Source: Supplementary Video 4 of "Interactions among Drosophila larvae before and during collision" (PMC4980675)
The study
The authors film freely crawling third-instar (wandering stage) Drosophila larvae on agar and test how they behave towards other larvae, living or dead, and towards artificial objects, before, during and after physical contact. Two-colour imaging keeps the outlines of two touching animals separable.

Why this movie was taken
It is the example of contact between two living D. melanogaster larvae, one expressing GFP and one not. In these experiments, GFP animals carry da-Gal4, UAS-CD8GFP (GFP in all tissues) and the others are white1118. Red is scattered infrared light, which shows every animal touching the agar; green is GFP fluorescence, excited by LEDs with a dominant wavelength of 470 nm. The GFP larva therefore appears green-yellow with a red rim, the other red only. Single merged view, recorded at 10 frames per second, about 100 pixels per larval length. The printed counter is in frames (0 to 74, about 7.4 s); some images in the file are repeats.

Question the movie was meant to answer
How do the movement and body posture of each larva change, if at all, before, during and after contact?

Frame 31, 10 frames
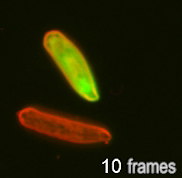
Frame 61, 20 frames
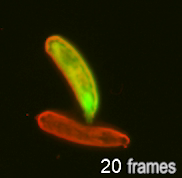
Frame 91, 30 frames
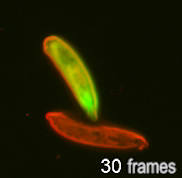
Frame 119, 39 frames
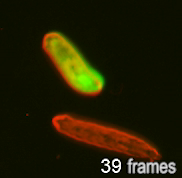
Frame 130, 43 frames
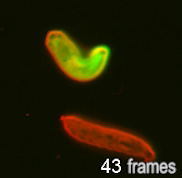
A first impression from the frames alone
Toucher freezes for about two seconds with its head apparently lifted, then withdraws soon after the neighbour's flank swells back toward it. Seen: from clock 16 the GFP head tip reaches or nearly reaches the flank and loses its infrared rim. Trunk, tail and internal GFP pattern then stay almost unchanged until about clock 35. The gap seems to open near clock 24 and narrow again near 31-35 as the neighbour's peristaltic wave passes, and withdrawal follows at 37-39. Known: in this imaging the infrared signal needs contact with the agar, so a rimless, dim tip suggests a raised head, and gentle anterior touch usually causes prompt withdrawal. Inference: the first contact may start sampling by taste or touch, with withdrawal triggered by a second push from the moving flank. Alternatively, the larva withdraws after a fixed sampling time. Companion movies with inert targets also show lingering of two to three seconds, which favours the fixed-time reading.

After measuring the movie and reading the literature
Touching larva pauses two seconds; already published
A fly larva that touches another's side holds almost still for about two seconds and then pulls back; the pause is what the source paper describes, and this one film cannot show that the neighbour's movement ends it.

First, what could not be tested: whether the neighbour's movement ends the pause needs many living encounters, and there is one; whether the head is raised needs a side view.

The larva that makes contact does stop. After its head reaches the neighbour's flank, frame-to-frame change in head and body drops to a few grey levels for about two seconds, then rises more than tenfold as it pulls away. The neighbour keeps crawling, and every third image is new, so this is not a frozen film.

Two details need correcting. The stillness is broken: at clock 24-26 the head backs off about two pixels and shifts sideways, and this, not the flank, opens the gap. And the flank does not swell before withdrawal: at clock 31-33 both edges of the neighbour move about two pixels in the same direction at constant width. The head leaves 0.3-0.5 s later.

A raised head is plausible only. The tip's GFP signal is lower in settled contact than when clear of the neighbour, but its infrared signal overlaps the range seen in free crawling. Shadowing would look similar.

Does the displacement trigger withdrawal? The evidence leans against needing it. The neighbour moves during nearly all of the pause, so some coincidence is expected. In 2 of 2 companion collision movies, larvae pause against a motionless artificial or dead larva and still withdraw. Published median collision length is similar for living and artificial partners, 2.5 and 2.3 s, although longer for dead ones, 4.2 s. A fixed timer fits poorly with Supplementary Figure 2, where collisions end with constant probability.

The pause is the central result of the source paper, named the KISS phase and interpreted as sampling by touch and taste. This encounter is printed in Figure 3g with the pause marked. Classical gentle-touch work reports withdrawal first and hesitation second; the reverse order in collisions is already the source paper's finding.

What is left unprinted is small: one brief interruption, seen with the living partner and in 0 of 2 motionless-target movies, where the head drifts slowly instead. Passive drag by the moving flank could explain it. Judgement (inference): an ordinary example of the published pause, about 90% likely to need no partner-driven trigger; no claim is made beyond the three collision movies examined.

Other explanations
1. Neighbour's push ends the pause. The needed test, withdrawal time against stride phase over many encounters, cannot be run. For: a 2 px flank shift 0.3-0.5 s before withdrawal (1 encounter). Against: the neighbour moves during nearly all of the pause, so coincidence is easy; the head did not move at the shift; 2 of 2 larvae leave motionless targets; published median collision is 2.3 s with still artificial larvae against 2.5 s with living ones. Not all against: dead larvae hold contact longer, 4.2 s. About 4%.
2. Fixed sampling time. For: pauses of about 2-3 s in 3 of 3 movies. Against: Supplementary Fig. 2 shows a near-exponential fall in collision lengths and states constant probability of termination; this concerns collision length, not the pause itself. About 3% as a strict timer.
3. The shift at clock 24-26 is passive drag by the flank. For: in the neighbour's direction of travel, absent with 2 of 2 still targets. Against: the tip also backs off and the body moves. About 35% for that shift alone.
4. The dim tip is shadowing or optical coupling beside the neighbour, not lifting. Needs a side view; about 35%.
5. Repeated frames. Rejected: every third image is new and the neighbour keeps crawling.

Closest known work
Nearest, opened: PMC4980675 (source paper), same encounter and same pause. Left as new: only the brief interruption and the size and timing of the neighbour's shift, in 1 encounter.
PMC3514245 (passages opened): gentle anterior touch gives quick withdrawal, brief hesitation, head swings and reorientation; differs in that withdrawal comes first, whereas here the pause precedes it.
PMC4270068 (abstract opening only): larval pheromones sensed by a ppk23/ppk29 neuron, a possible sampled cue.
PMC3549958 (abstract only): the imaging method.
PMC7173939, PMC3748116 (abstracts only): larval reactions to mechanical stimuli, not larva-larva contact.

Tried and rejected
A first gap measure with a dilated mask had a floor of 2.2 px; replaced by edge profiles and valley brightness. The raw flank threshold at the tip was noisy; column-averaged edge used. One registration script failed. Flank texture registration was weak (correlation 0.70-0.99) and head registration to whole pixels missed the small shift at clock 24-26, so neither carries a claim. IR/GFP ratio did not separate contact from free crawling. Swelling rejected: both edges move. My earlier wording that head movements follow completed neighbour waves was withdrawn: the second wave is still running at withdrawal. Side views and neuron silencing are not available.

